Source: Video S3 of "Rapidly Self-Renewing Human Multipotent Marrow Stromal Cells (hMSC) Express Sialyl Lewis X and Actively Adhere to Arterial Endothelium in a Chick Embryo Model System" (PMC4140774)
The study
The authors inject fluorescently labelled human bone marrow multipotent stromal cells (hMSC) into a large vein of the chorioallantoic membrane (CAM), the external respiratory organ of the chick embryo, in 11-day-incubated eggs. They film the CAM vessels live and test whether blocking antibodies against surface molecules on the hMSC change how the cells behave there.

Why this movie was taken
It is the control condition of the antibody experiments; the hMSC were treated with an isotype control antibody. The hMSC carry a green dye. Texas Red-labelled BSA, injected with the cells, gives red vessel contrast. The filmed vessel is an artery. Single-panel wide-field time-lapse at 100× magnification. The caption gives one image every second; the methods describe ten 100 ms exposures captured every second for velocity, at 40×, so the true frame interval is unsure. No clock or scale bar is visible in the two frames seen. The frames are noisy, with green over much of the field and an orange-red band.

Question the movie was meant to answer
How do control-treated hMSC move, if at all, within a CAM artery after injection?

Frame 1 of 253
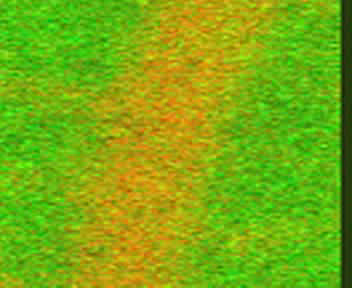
The chick embryo's heart drives oxygen-poor blood through this artery toward the CAM's capillary plexus, where gas is exchanged through the shell before veins carry the blood back. The lumen is filled with labelled albumin, a plasma protein mostly retained by the endothelium: Texas Red-BSA forms a broad oblique band with blurred margins, showing that the tracer injected into a vein has already passed through the embryo's circulation and reached the arterial side. Weaker tracer signal beside the band could be small side vessels or out-of-focus plasma.

The human stromal cells should arrive by the same route. Each is large compared with a capillary, so it may be swept along, lodge where vessels narrow, or be slowed by adhesion to endothelium. In other systems, leukocytes roll and arrest through selectins and integrins; whether hMSC use comparable contacts against arterial shear is what the blocking antibodies test. Here the isotype antibody should leave those surface molecules free, giving the baseline behaviour.

At this moment the artery is perfused with tracer, but I can identify no individual hMSC within it. The diffuse signal in the cell-dye channel spreads across the surrounding tissue, so it is probably amplified background rather than cells. One frame cannot show flow speed or direction.

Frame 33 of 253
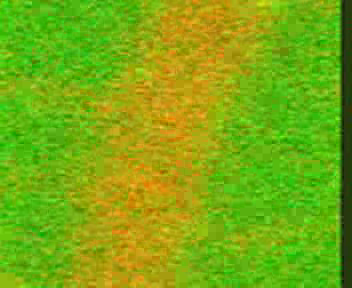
The blood carries one labelled hMSC straight through the artery, without a pause I can detect. The cell, bright with its own dye, enters at one end of the visible segment soon after the previous frame. It keeps to mid-stream, advances at an even pace of a little over two cell widths per exposure, and has left before the current frame. As this is an artery, that direction should be toward the capillary plexus.

Such steady passage on the axis, where flow is normally fastest, fits free transport in plasma. Rolling would probably be slower, jerky and along the wall. The cell draws a streak far longer than wide, and successive streaks nearly join end to end, so its length is probably motion during exposure rather than a stretched cell; a small clump remains possible.

Afterward the lumen again shows mainly labelled albumin, with no hMSC held on the endothelium. A thin rim of cell-dye signal has just appeared at the upstream lumen margin, probably another hMSC entering along the wall. One passage in this control shows that untethered transit occurs, but not how often cells adhere.

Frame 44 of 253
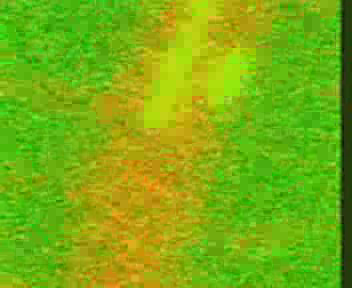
Two hMSC now travel the same way through the artery at very different speeds, so the blood is not carrying all of them alike. The slower cell, probably the one first glimpsed at the upstream margin, follows the lumen edge about three-quarters of the way from axis to wall. It advances a short distance between successive distinct images and stays compact until it elongates in the current frame, when it also seems to speed up. Its apparent pauses coincide with unchanged background noise, so they are probably repeated images rather than arrests. The faster cell appears only now, nearer mid-stream, as a much longer streak.

The marginal cell could be rolling, with brief bonds to endothelium forming and breaking under shear. However, plasma also moves slowest beside the wall, so a free cell there would lag too; its speed-up might reflect released bonds, a shift into faster flow or pulsatile flow. Neither cell shows firm adhesion.

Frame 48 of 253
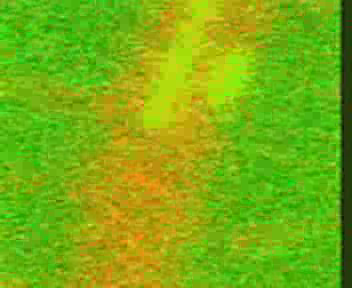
Neither hMSC visibly moves over this interval, but this is almost certainly one exposure shown repeatedly rather than two cells arresting. The mid-stream cell keeps the same long streak, whereas a cell that had stopped would shrink to a compact spot. The background grain also persists, changing only as compression refines it. The interval therefore adds no evidence of firm adhesion.

The held image does allow a fair comparison, because both cells were recorded during the same moment of the heartbeat. The mid-stream cell's streak is at least twice as long as the marginal cell's and is cut off at the edge of the view. Pulsatile flow could still explain why the marginal cell sped up earlier, but it cannot by itself explain why that cell lags its neighbour now. Slower plasma near the wall, or transient bonds with endothelium, remain the likely causes, and this image cannot separate them.

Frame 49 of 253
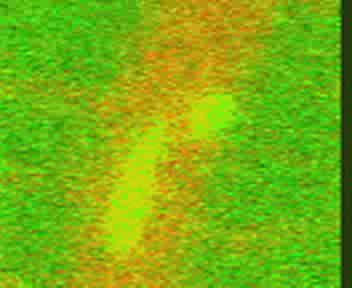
Both hMSC are moving on through the artery, which confirms that neither had arrested during the held image. Over the same interval the mid-stream cell advances about three times as far as the marginal cell. Its new streak starts about where the old one ended, so the length is mainly motion during a nearly continuous exposure, making a clump less likely.

The marginal cell follows the lumen edge and looks a little more compact than before, but it covers nearly its own diameter, about the same as in the step before. It has therefore kept its slow pace, and the longer image in the held exposure was not the start of a release from the wall.

A threefold lag is within reach of slow plasma beside the wall. But a cell this large relative to the lumen also projects into faster layers, so transient endothelial bonds or wall friction may add drag. The cell's depth is unknown, so rolling remains possible but unproven.

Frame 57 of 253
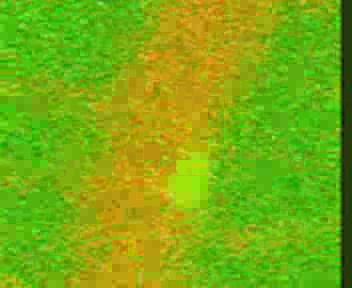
The two hMSC now part company: the blood sweeps the mid-stream cell out of the visible artery, while the marginal cell follows more slowly and unevenly along the lumen edge. Only two distinct images fall in this interval. In the first, the marginal cell's step shrinks to about half its diameter, whereas its neighbour, its streak partly beyond the view, keeps its earlier pace and goes five to six times as far. In the second, the marginal cell covers nearly twice its previous distance and still looks compact.

Because the mid-stream cell did not slow when the marginal cell did, a weak phase of the heartbeat is unlikely to explain that short step; the cause was probably local, such as brief endothelial bonds, wall friction or a drift into slower plasma. It is not proof of rolling. The recovery is harder to read. With the neighbour gone, nothing in the lumen shows whether the heartbeat sped all the blood at once, and a drift into faster plasma or a skipped exposure would look similar. The cell keeps advancing between distinct images, so any contact is too brief or weak to hold it firmly here.

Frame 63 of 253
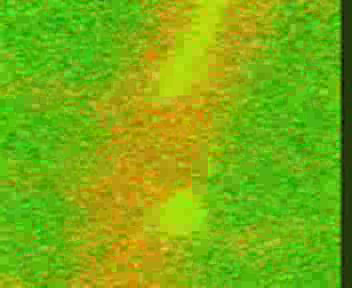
The artery now brings in another hMSC near mid-stream, while the marginal cell is still only creeping along the lumen edge. Just one new exposure falls in this interval, and the earlier stillness is again a held image. In it, the marginal cell has advanced by less than its own diameter and looks nearly round. The newcomer leaves a streak at least twice as long as wide, cut off at the upstream edge of the view.

The newcomer supplies the reference lost when the first neighbour left: blood near the axis is moving quickly at this same moment, so a weak phase of the heartbeat cannot explain the marginal cell's slow progress. Its rounder image suggests little movement during this exposure, perhaps slowing after its faster step, though compression makes that uncertain. Stop-and-go contact with endothelium would fit, as would slow plasma near the wall with simple friction. Free transit now recurs in the control, and firm adhesion is still not seen.

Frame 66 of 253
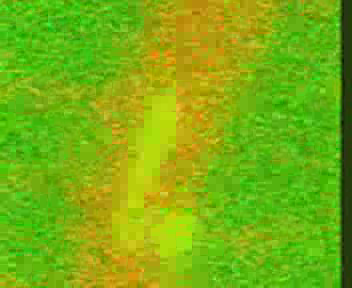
The marginal hMSC stays in its slow phase while fast blood carries the newcomer up beside it near mid-stream. Only one new exposure falls in this interval. In it the marginal cell advances about two-thirds of its diameter and stays compact, while the newcomer's leading end travels roughly five times as far. Its complete streak begins about where the last one ended, again indicating motion rather than a stretched cell.

That gap repeats the five- to sixfold lag seen in the last step shared with the first neighbour, and this is the second short step in a row while axial flow is fast. In an ideal round vessel with a parabolic flow profile, plasma three-quarters of the way out would lag the axis only about twofold. The cell is therefore slower than that simple estimate, so added drag at the wall, perhaps intermittent endothelial bonds, becomes more likely. Blur makes the wall position uncertain, depth is unknown, and a large free cell beside a wall also lags its plasma, so friction in the slowest layer is not excluded. The marginal cell still creeps rather than arresting, and the passing cell causes no obvious sideways displacement.

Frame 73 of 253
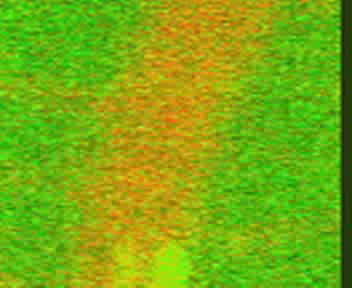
The blood carries the mid-stream hMSC past the marginal cell and partly out of the visible artery, while the marginal cell keeps creeping along the lumen edge. One new exposure falls in this interval. In it the trailing end of the mid-stream streak moves about five times as far as that of the marginal cell, which shifts by roughly two-thirds of its diameter. The marginal cell is also the brighter of the two, as expected if slower movement concentrates its dye signal, although focus or dye loading could contribute.

This is the third short step in a row, all of similar size, so the slow phase looks more like steady creep than stop-and-go. Across its whole passage the cell's steps have stayed between about half and one diameter. The case for bonds that repeatedly form and release therefore rests mainly on one short step followed by a longer one earlier. Continuous rolling, wall friction or slow near-wall plasma would each fit. Its downstream end is cut off by the view, but it has not arrested.

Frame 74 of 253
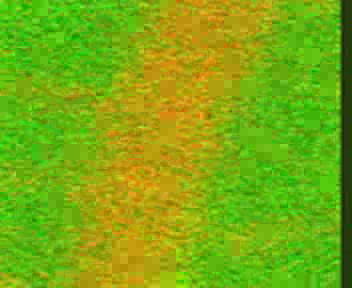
The blood clears the mid-stream hMSC from the visible artery, and the marginal cell has nearly followed it out along the lumen edge. In this one new exposure the marginal cell's trailing end appears to move downstream by roughly three-quarters of its diameter, leaving only a remnant of dye signal at the edge of the view. Coarse compression makes that distance approximate, and some of the remnant could be left over from the previous image.

A fourth short step, close in size to the last, supports steady creep over stop-and-go in this phase. The speed ratio can no longer be measured, because the mid-stream cell's exit gives only a minimum distance. Continuous rolling on weak, short-lived endothelial bonds, wall friction and slow near-wall plasma all still fit. Albumin tracer again dominates where both cells were, so neither was held firmly by the endothelium in this stretch.

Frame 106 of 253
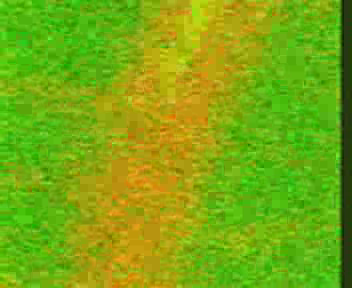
The blood sweeps two more hMSC through the artery side by side, both far faster than the marginal cell that has just left. Each enters upstream and lies off the axis, one toward either side, but neither touches the lumen margin: both travel roughly midway between axis and wall. They draw long, narrow streaks, and successive streaks meet roughly end to end, again indicating motion. One covers about a third more distance than the other per exposure. Both then clear the view, leaving only tracer.

Their position fits free transit, since plasma midway out still moves at much of the axial speed. The pair therefore does not show that a cell at the wall can move fast, and so does not weaken the idea that slow near-wall plasma held back the earlier cell. The unequal pace at similar distance from the axis could reflect different depth or a skewed flow profile.

A fainter elongated signal is now entering near mid-stream. It bends in two offset segments, so it could be one moving cell or two. No hMSC remains held on the endothelium.

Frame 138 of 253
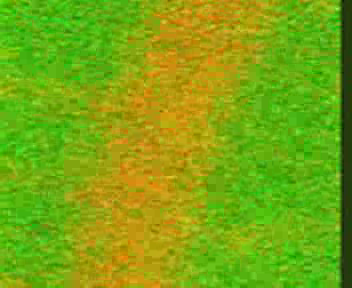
The blood carries the faint hMSC signal quickly through the artery, and the lumen then runs empty of visible cells for most of this interval. The signal lies near mid-stream in a new exposure, its main streak beginning about where the last one ended. In the next exposure a streak starts where that one stopped and runs out at the downstream edge of the view; one exposure later it is gone. That chain of streaks matches free transit with the plasma, with no sign of slowing at the wall.

The two offset segments still follow the oblique vessel axis, so they may be one streak broken up by compression. A weaker extension reaches farther downstream than the main streak, however, so a second, dimmer or out-of-focus cell travelling ahead is possible.

Labelled albumin persists along the artery while cells are absent, so tracer and hMSC are not distributed alike: the protein stays mixed in the plasma, whereas cells arrive sporadically. Some hMSC have probably already lodged in capillaries, but this view cannot show that. No cell remains visibly attached to the endothelium here.

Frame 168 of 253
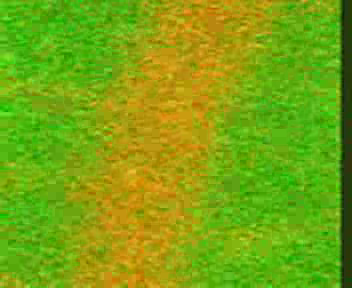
The blood brings one or two more hMSC quickly through the artery, and they leave nothing attached behind them. Cell-dye signal appears early near mid-stream at one end of the visible segment. Soon afterward a clear streak, about three times as long as wide, lies near mid-stream at the opposite end. Both lie along the oblique vessel axis, as expected if one cell is carried in the fast central flow. I cannot follow a distinct cell between them, however, so they could be two cells.

By the next distinct image the streak is gone, which fits free transit rather than rolling or arrest. The lumen then shows only labelled albumin up to the current frame. Slow movement along the margin, as in the earlier cell, is not repeated here, so that behaviour looks like a minority in this control. The sample is small, though, and cells stopped in downstream capillaries would lie outside this view.

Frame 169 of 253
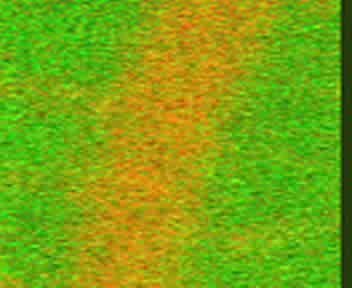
The artery shows no visible change over this single step: labelled albumin still fills the lumen, and no hMSC enters, passes or stays on the wall. The fine grain changes everywhere at once, in tissue as well as vessel, because this is a new exposure, recorded more sharply than the last. The grain is therefore noise and says nothing about flow or cells.

The new exposure does give an independent check on the last note. Neither lumen margin holds a compact spot of cell dye, so the fast cell that left earlier was not followed by one caught on the endothelium and hidden by coarse compression. A dim or out-of-focus cell could still be missed against this background. The albumin band keeps its width and position, which suggests that the artery remains open and perfused between the sporadic arrivals of cells, though an even tracer cannot itself reveal flow.

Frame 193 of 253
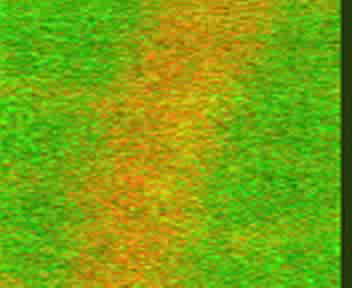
The artery carries only labelled plasma for most of this interval, then probably another hMSC moving fast. Albumin keeps filling the lumen with no distinct cell until the last exposure, when a faint, elongated cell-dye signal appears along the vessel axis, between mid-stream and one margin. It is barely visible at first and becomes clear in the current frame only because the same exposure is shown more sharply. It covers roughly 40% of the visible segment and was absent in the exposure before, so it cannot be a cell that had been sitting on the endothelium.

A fast cell would look like this, because its dye signal is spread along the path it covers during one exposure. Several cells in file, or one out of focus, would also fit, and a single exposure gives no direction. If this is one cell, it supports free transit as the usual behaviour in this control; the slow marginal cell remains the exception.

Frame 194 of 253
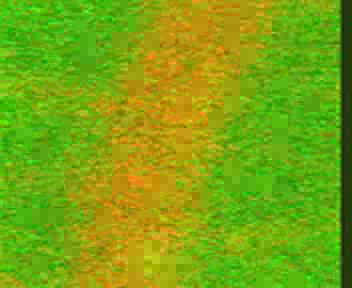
The blood carries the faint hMSC signal on through the artery, which supports the earlier reading of a cell in rapid transit. Over this one step the elongated signal clears from the middle of the visible segment and albumin tracer again dominates there. A new patch of cell-dye signal lies farther along the vessel axis, near the edge of the view and just beyond where the streak ended.

That displacement supplies the direction the single earlier image lacked. A cell bound to endothelium would have kept its place, and the slow marginal cell advanced less than its own diameter in most steps, whereas this signal shifts by about two and a half cell diameters, within the range of the mid-stream cells.

The patch is coarsely compressed and lies close to the edge of the view, so its short length does not show that the cell slowed. A second cell could also be appearing there as the first becomes too faint to see. Either way, nothing remains attached along the stretch just vacated, which adds to the evidence for free transit in this control.

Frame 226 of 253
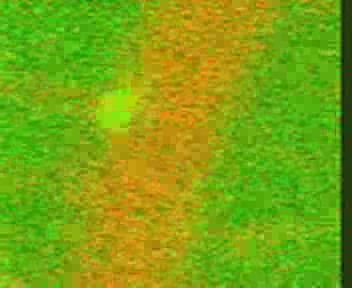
The artery now brings in a slow marginal hMSC along the side opposite the earlier one, after the faint fast signal clears and the lumen carries only labelled albumin for most of the interval. The cell enters at the upstream lumen edge as a short streak along the vessel axis and is still elongated in the next exposure. In the one after that, shown in the current frame, it is nearly round. Each step carries its centre downstream by only about one diameter, and the last advance of its leading end is shorter than the one before.

The rounder image suggests that it slowed along the wall, as weak endothelial bonds catching a cell under shear would do. Simple friction, slow near-wall plasma or a weaker phase of the heartbeat could also slow it, and no mid-stream cell is present for comparison. The faint trail upstream may be left over from the previous image, so it is not evidence of a tether.

Slow marginal movement thus recurs in this control beside fast transit, and it is not confined to one side of the artery. The cell shifts between images, so firm adhesion is not yet shown.

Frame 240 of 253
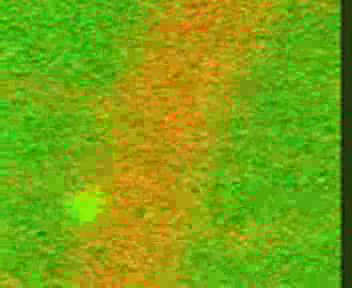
The second marginal hMSC travels along the lumen edge at about one diameter per exposure, then slows almost to a standstill. From its nearly round state it first draws a streak about twice as long as wide, which begins about where the cell had been. It then advances roughly another diameter while shortening. Finally it shifts only about a quarter of its diameter and becomes round and bright, its dye signal concentrated in one place.

The pace up to then is fairly even, so the uneven part is one abrupt slowdown and not a repeated stop-and-go. A weak endothelial bond catching the cell under shear would produce such a slowdown, and so would firmer contact with the wall. Steady drift in slow near-wall plasma fits less well. A weak phase of the heartbeat could also do it, and no mid-stream cell is present to show whether all the blood slowed.

In the last images the cell does not visibly advance although the fine grain changes. That is one exposure held while compression refines it, so it is not evidence of a longer arrest, and firm adhesion remains unproven.

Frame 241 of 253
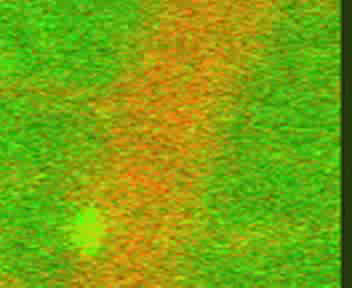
The second marginal hMSC is on the move again, so its near-standstill was at most a brief pause and not firm adhesion. In this new exposure the cell's centre shifts downstream by roughly two-thirds of its diameter. Its round shape also lengthens to about one and a half times its width, with the leading end moving farther than the trailing end. Because the trailing end still overlaps the cell's last position, the lengthening is probably motion during the exposure, although a cell stretched by shear against a lingering bond cannot be excluded.

This adds another faster step to the uneven sequence, as expected if weak endothelial bonds held the cell and then gave way. The cell heads along the artery, perhaps slightly inward from the lumen edge, so a drift into quicker plasma could also explain it. A stronger pulse remains possible too, since no mid-stream cell is present to report the flow.

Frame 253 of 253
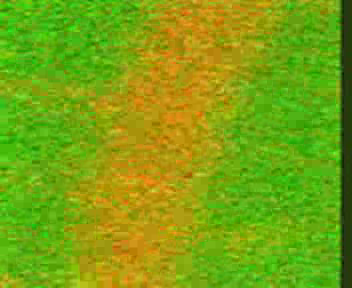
The second marginal hMSC leaves the visible artery, so its near-standstill ended in release rather than lasting adhesion. Only two new exposures clearly add movement. In the first, the cell's trailing end advances a little more than one cell width, a longer step than the last, while the cell stays near the lumen margin and reaches the edge of the view. In the second, its body has gone, leaving a faint rim that may be the trailing end or a compression remnant.

This slow-then-faster exit fits weak endothelial bonds giving way under shear. A stronger pulse or a drift into quicker plasma would fit too, because no mid-stream cell reports the flow.

Over the whole movie, control hMSC mostly pass freely, while at least two move slowly along the margin, unevenly enough to suggest rolling without proving it. None is seen firmly held here, though capillary lodging lies outside this view.

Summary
The chick heart pumps plasma and injected hMSC through this CAM artery, presumably toward the capillary plexus. Flow carries cells forward, while contact with the endothelium or slower plasma at the wall can hold them back. Times are frame numbers: the file shows about 59 distinct exposures, each held for four or five frames, and the true interval is unsure. Streaks that nearly join end to end mean that each exposure fills most of the interval, which fits ten 100 ms exposures per second better than one per second.

Texas Red-BSA fills the lumen throughout. One hMSC crosses on the axis at frames 6–18. From frame 31 to 74 a slow cell creeps along one margin in steps of half to one diameter, while two mid-stream cells pass about three to six times faster. At frames 79–90 a fast pair sweeps through, each cell about midway between axis and wall. Faint or elongated signals at frames 104–116, 143–155 and 190–198 fit further fast transits, separated by stretches of plasma without visible cells. At frames 216–253 a second slow cell follows the opposite margin, nearly stops once, moves on and leaves. No cell is seen to stay attached.

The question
The movie answers this partly. Control hMSC all keep moving downstream, in two ways. Most pass quickly away from the wall and leave motion streaks. Two move slowly along the margin (frames 31–74 and 216–253). The comparison at frames 44–73 is strongest, because slow and fast cells share the same exposures, so pulsatile flow alone cannot explain the lag. At one step (49 to 53) the slow cell's advance nearly halved while its neighbour kept pace. Rolling through weak endothelial bonds is plausible, but wall friction or slow near-wall plasma is not excluded. No firm adhesion is seen. In other work, MSC passed over lung endothelium under flow without rolling and stopped in mouse lung vessels by size obstruction (PMC7933415), so rolling should not be assumed. Absolute speeds, adhesion frequency and any antibody effect cannot be judged from this one movie.

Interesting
1. Speed follows distance from the wall, but perhaps not fully. Fast cells lie within about half the lumen radius, and both slow cells about three-quarters out or beyond. A parabolic flow profile predicts roughly a twofold lag at three-quarters, yet the first slow cell lagged three- to sixfold. The excess could be endothelial bonds, ordinary wall drag on a large cell, or a cell deeper against the wall than it looks. Confidence is moderate for the pattern and low for bonds. Track cells in three dimensions with inert beads of similar size, then repeat with blocking antibodies.

2. The two slow cells follow opposite margins (frames 57 and 240). A single sticky patch of endothelium is therefore unlikely, and braking may be possible along much of the wall. Confidence is high for the sides but low for the inference, with only two cells. Map many slow tracks against stained endothelial ligands.

3. Vein-injected cells reach an artery, so some have passed the heart, and they arrive sporadically, sometimes in pairs. This could reflect recirculation, release from lodging sites or clumping. Confidence is high for reaching the artery and low for the cause. Film with a clock from injection, count arrivals at paired arteries and veins, and check the suspension for clumps.

